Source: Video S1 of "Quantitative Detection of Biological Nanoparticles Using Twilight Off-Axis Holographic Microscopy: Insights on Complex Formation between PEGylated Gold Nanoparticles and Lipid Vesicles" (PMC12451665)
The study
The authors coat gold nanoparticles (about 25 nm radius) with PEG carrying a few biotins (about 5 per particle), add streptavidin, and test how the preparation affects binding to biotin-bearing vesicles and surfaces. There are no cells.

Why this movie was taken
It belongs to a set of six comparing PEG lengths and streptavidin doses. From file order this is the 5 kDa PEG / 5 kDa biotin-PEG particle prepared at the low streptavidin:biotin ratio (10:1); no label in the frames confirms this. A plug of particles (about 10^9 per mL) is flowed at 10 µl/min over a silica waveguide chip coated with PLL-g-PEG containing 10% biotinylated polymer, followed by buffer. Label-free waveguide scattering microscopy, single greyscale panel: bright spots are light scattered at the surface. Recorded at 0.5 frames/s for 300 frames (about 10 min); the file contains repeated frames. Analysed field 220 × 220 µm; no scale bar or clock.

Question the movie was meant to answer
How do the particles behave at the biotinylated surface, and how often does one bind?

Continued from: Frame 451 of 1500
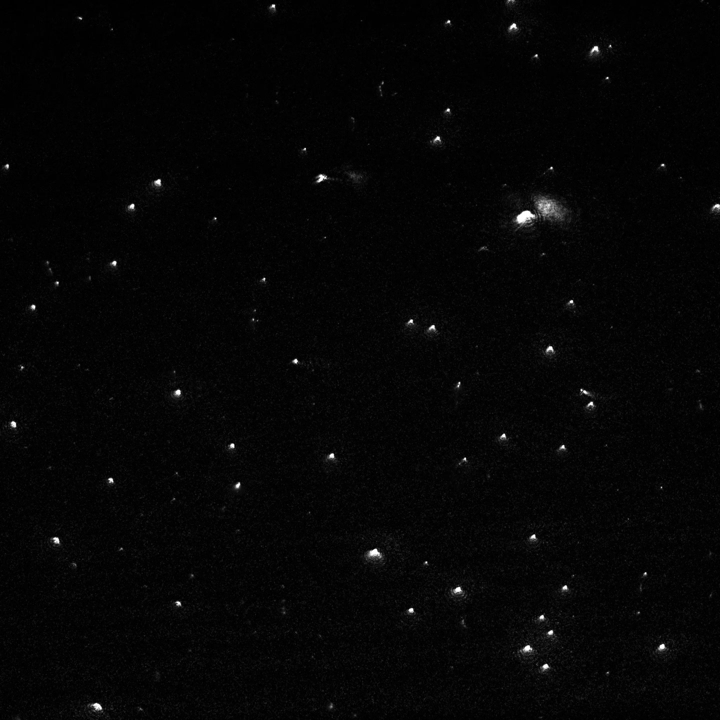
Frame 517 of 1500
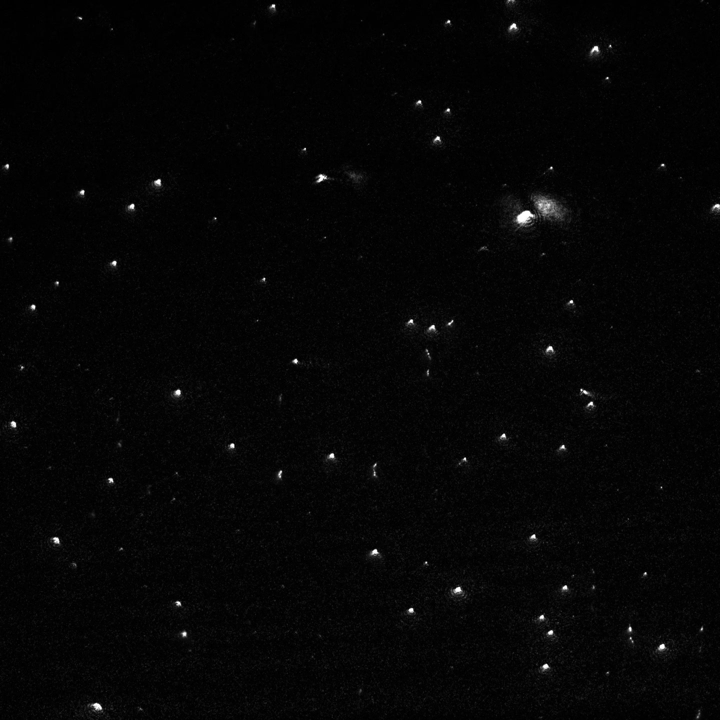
The surface loses a particle that looked securely captured and gains little over these 26 or so seconds. The brightest, ringed member of the tight group holds for about the first ten seconds, then is gone by the next image, without dimming beforehand. It had stayed for nearly two minutes, so I gave long dwell too much weight as evidence for a streptavidin–biotin link. Probably it was a cluster held by several weak contacts, although a biotin-linked surface polymer could also have come away with it. The other three stay, the newest now for about 80 seconds and the others for about two minutes, which argues against a local loss of coating. A smaller particle leaves earlier, after about 24 seconds, and one that lands late in the interval has kept its place for about four.

The ringed lodged object stays bright until the current image, when it dims strongly in place and loses its halo, again suggesting that it shed material or tilted. The bright arrival seen once last time left promptly. Beaded tracks keep passing along the flow axis, so particles are still delivered, mostly without being retained. Several compact newcomers appear only now, so whether they bind is still open.

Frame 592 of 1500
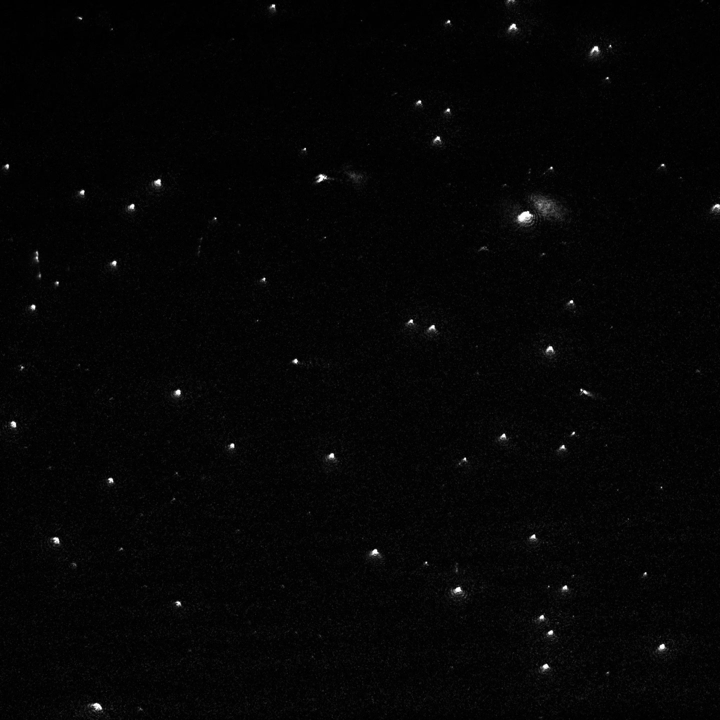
The particles visit the surface less often, while losses and captures nearly balance over these 30 seconds. A particle that landed about 54 seconds earlier is gone by the first new image. The one beside the elongated fixed deposit holds for roughly the first 14 seconds, then is gone without dimming first, after well over a minute of dwell. A beaded track along the flow axis touches that very site as it vanishes: either the released particle being swept off, or a passer-by that struck it or passed by chance.

Most compact newcomers from the previous frame left by the next image, so they were only visitors, but one of them stays throughout, as does the particle that had landed just before it. A small particle that lands in the first new image has kept its place for about 28 seconds, and a fainter one for about 26. All are capture candidates. The three remaining members of the tight group also persist, now for about two to two and a half minutes, which long-lived biotin links would allow but does not prove.

Only a few tracks appear per image, so the particle-rich plug may be thinning, though short lulls have occurred before. The very bright lodged object's haze weakens in the current image; the ringed one no longer changes.

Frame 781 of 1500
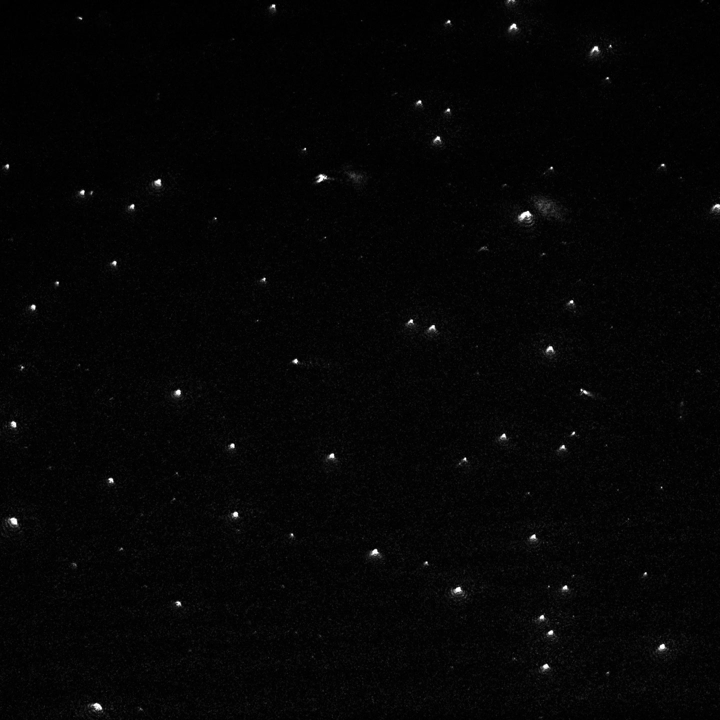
The surface now keeps a few more particles than it loses, even as fewer pass by. Over about 75 seconds, a ringed, bright particle lands at the field edge and holds for at least 50 seconds. A bright compact one settles some 70 µm away and stays for over 40, a less bright one has held for about 20 and a faint one for about 30. The ringed one is probably a cluster, whose several streptavidins could make several contacts. One bright held scatterer lets go about 14 µm from the edge arrival after nearly three minutes in place, and a faint one leaves elsewhere after about two. The edge arrival and the bright one are both present before its loss, so the particle did not simply relocate.

The other held scatterers persist, including the three survivors of the tight group, now for about three to four minutes. Such stability favours biotin links, though multiple weak contacts or nonspecific adhesion remain possible.

Beaded tracks dwindle to about one per image, supporting a thinning plug. If buffer is following, continued retention would test how firmly these particles are held. The very bright lodged object's haze weakens further, while the object itself stays anchored.

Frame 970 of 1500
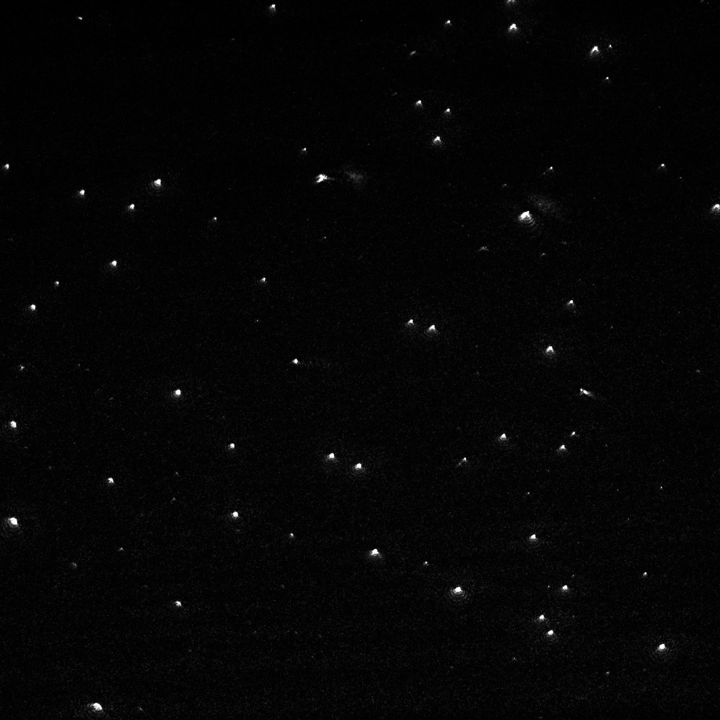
The surface is now mostly retaining what it holds, while few new particles reach it. Over about 75 seconds nearly every held scatterer keeps its place and brightness, including the bright ones at the field edge. If buffer has replaced the plug, as the sparse traffic suggests, this is the expected rinse test: many of the weakest contacts have already let go, leaving streptavidin–biotin links, multivalent PEG contacts or fixed deposits.

The one clear loss is early, and it is the longest-held yet: a member of the tight group disappears within the first few seconds, about four minutes after it landed. The two remaining members, about 10 and 15 µm away, stay, so its own hold probably failed rather than the coating.

Delivery has not stopped. Occasional beaded tracks and one-image visitors still appear, a faint elongated arrival holds for about 25 seconds, and a bright particle landed about two seconds ago some 9 µm from a held one. Only its persistence can show capture. The lodged object's haze weakens again, late in the interval, without it moving.

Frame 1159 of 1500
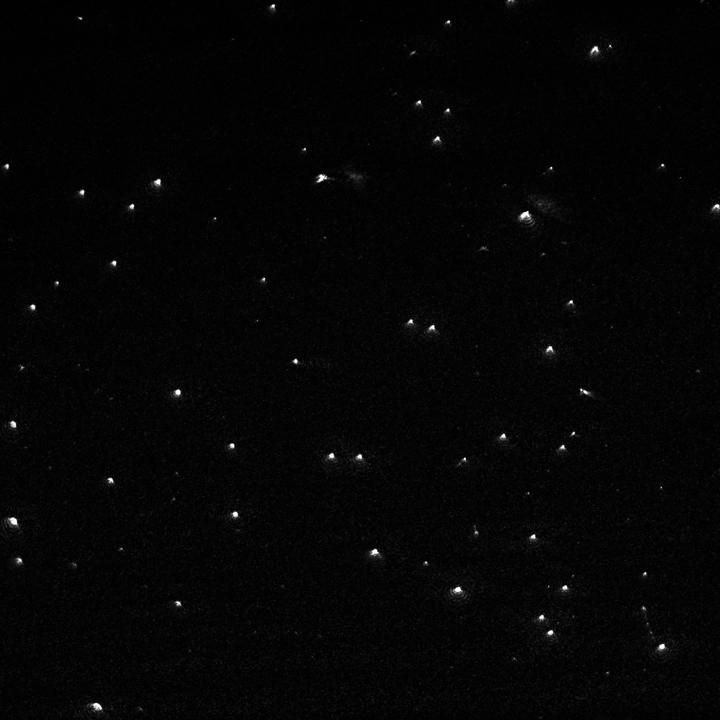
The surface has almost stopped exchanging particles: over about 75 seconds it keeps nearly everything and loses three scatterers at different times. A bright one near the field edge goes within the first 13 seconds while its edge neighbour stays, a fainter one leaves about halfway through, and another small one near the end. They had been held for about four, two and six and a half minutes, so these were not simply the weakest contacts; holds of several minutes still fail now and then.

The bright particle that had just landed about 9 µm from a held one creeps before it settles. By the next image it sits about 2 µm along the flow axis, stays there for about six seconds, then shifts roughly 0.9 µm further the same way and does not move again for over a minute. At each step the old site empties as the new one fills and the brightness stays similar, so one particle hopping or being dragged until a firmer hold forms is likelier than two successive replacements.

A few visitors still pass, so delivery has not ended. One beaded track runs up to a held particle, which remains. A compact, fairly bright newcomer near the edge appears only now. The survivors fit streptavidin–biotin links, but persistence alone cannot rule out several weak PEG contacts or fixed deposits.

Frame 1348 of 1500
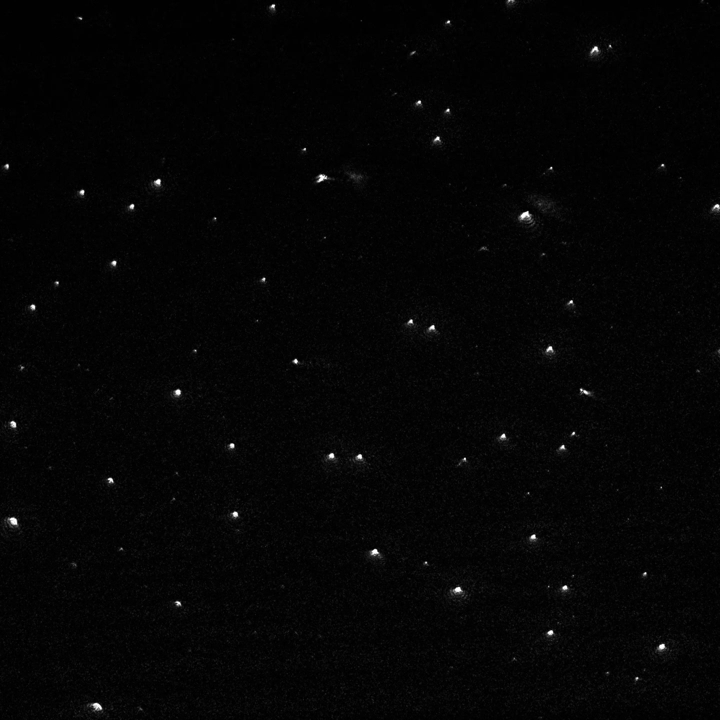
The surface is still holding almost everything, and a few small arrivals offset one clear loss over these 75 or so seconds. A bright member of the former tight group is held through the first 13 seconds, then is gone by about 25 seconds without having dimmed, nearly six minutes after it landed, while its neighbour about 5 µm away, the last of the four, stays. Its own hold probably failed, as in earlier losses, rather than the coating there.

One faint particle lands within the first 25 seconds, about 12 µm from a bright held one, and keeps its place for about 50 seconds. Another lands later and holds for about 28, and a third at the field edge for about 14. The first two are much dimmer than the ringed scatterers, so they could be single particles, which is the case the binding question most concerns.

The compact edge newcomer from last time leaves within 13 seconds, so it was only a visitor. One beaded track and a few brief visitors show that delivery persists at a trickle, probably as residual plug in buffer. Streptavidin–biotin bonds would explain the steady survivors, but dwell alone cannot exclude multiple weak contacts.

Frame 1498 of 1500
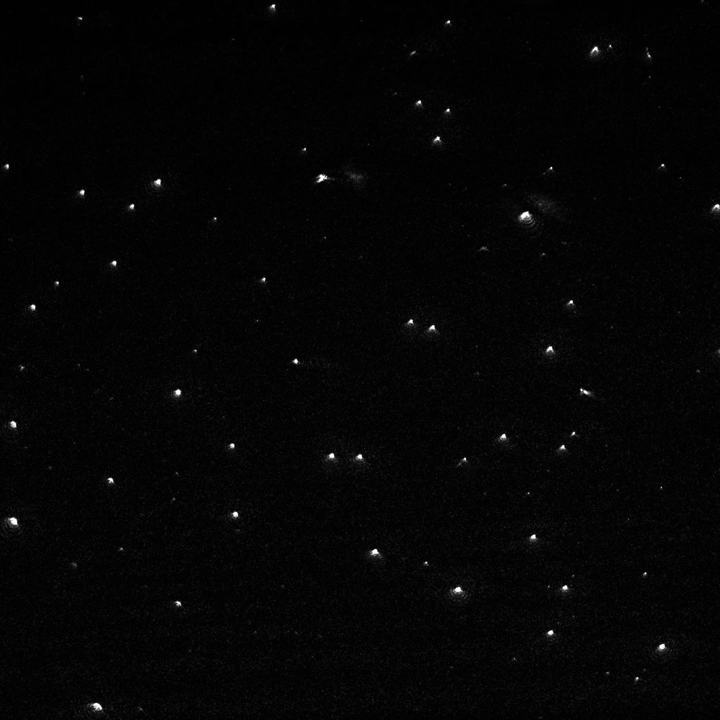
The surface ends the movie almost static, holding nearly everything through this last minute and losing one bright scatterer at the field edge. It goes within the last ten seconds, more than eight minutes after it landed with the early plug, while neighbouring scatterers remain, so its own hold probably failed; even a very long dwell does not guarantee a permanent bond. The other bright scatterers keep their places, and so do the small faint ones, including the recent arrivals, so at least some dim, possibly single particles are held too.

Delivery persists at a trickle. One visitor appears about 8 µm from a held pair and a beaded one beside another held particle, both brief. A streaked particle with faint beads trailing along a similar axis is present only now.

Over the whole movie, visits far outnumber lasting holds, as expected if few contacts bring a free streptavidin pocket to an accessible biotin, or if many particles carry no streptavidin. The late stability fits streptavidin–biotin bridges, but without a biotin-free comparison surface, multiple weak PEG contacts or nonspecific adhesion remain possible, and some survivors were present before the plug.

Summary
PEG-coated gold particles arrive by flow and diffusion. A lasting bridge needs a streptavidin on the particle with a free pocket to reach a surface biotin. About 40 scatterers, many faint, present at the start never moved in 10 minutes, so they are background. One bright particle stopped briefly at about 50 s; the plug arrived at about 64 s (just before frame 172). Traffic was heavy until about 3.5 min, mostly as brief visits or beaded tracks along the flow.

Held newcomers, leaving out two very bright lodged objects, numbered about 18 in frame 262, 29 in 388, 30 in 592 and 35 at the end. Most accumulation was therefore over by 2.6 min, while traffic was still heavy. Traffic then thinned, probably as buffer followed, and small gains and losses nearly balanced. Of the 30 or so held at frame 592, about 25 were still there at the end. Of the tight group of four, which landed between 1.3 and 2.1 min, members left at about 3.2, 5.3 and 8.0 min, after about 2, 4 and 6 min of dwell; one remains.

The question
Largely, as far as one movie can. The particles mostly visit briefly; a minority stay for seconds to minutes, and some for the rest of the movie. From 64 s to frame 388 net retention was about one particle every 3 s in the field; from 388 to 592 it was near zero. Frames 172–262 show visits and first holds, 388–592 the plateau, and 781–1498 the retention.

The companion movies help. If the files are in the listed order, the medium streptavidin dose retained about 150 particles by the same time and the high dose about 830, roughly 5 and 25 times as many, with far fewer one-image visits at high dose. Holds also lasted better: of those present at frame 592, about 80% survived to the end here, 95% at medium and 99% at high dose. So retention and its durability both rise with streptavidin, which argues that most lasting holds in the set depend on it. The authors suggest that many low- and medium-dose particles carry none. The medium-dose movie starts with 33 of the 36 late scatterers of this movie at the same positions, so the same chip area was apparently reused and these holds outlast the recording. Display gain may differ between movies. The movie cannot say which individual holds here are streptavidin–biotin, whether each is a single particle, or what fraction of visits bind; a biotin-free surface is still missing.

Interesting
1. Held particles usually leave abruptly, without dimming, after seconds to more than eight minutes (frame 1498), while neighbours stay. The spread is well measured; the cause is not. Weak multivalent PEG contacts, biotin bridges, or bridges to polymer that itself detaches are all possible. Because losses are rarer at higher streptavidin dose, several bridges per particle may be what makes a hold last. Dwell-time distributions on biotin-free, biotin-blocked and covalently anchored surfaces would separate these.

2. A bright particle moved about 2 µm along the flow axis, paused about six seconds, moved another 0.9 µm the same way and then stayed to the end (frames 970–1498). Each step emptied one site as the next filled, so I have moderate confidence that it is one particle. Hopping before firm capture resembles how some viruses search a receptor layer, though dragging of a weakly held cluster would look the same. Faster imaging with identity tracking, at varied flow and biotin density, would test it.

3. The two very bright lodged objects lost haze and signal without leaving: one in three abrupt steps (frames 418, 451, 517) and then no further, the other gradually between about frames 546 and 941. Aggregates may shed material, settle or tilt while anchored; dust is also possible. I am confident of the change, not of the object. Electron microscopy of the same site, and size-filtered samples, could tell.

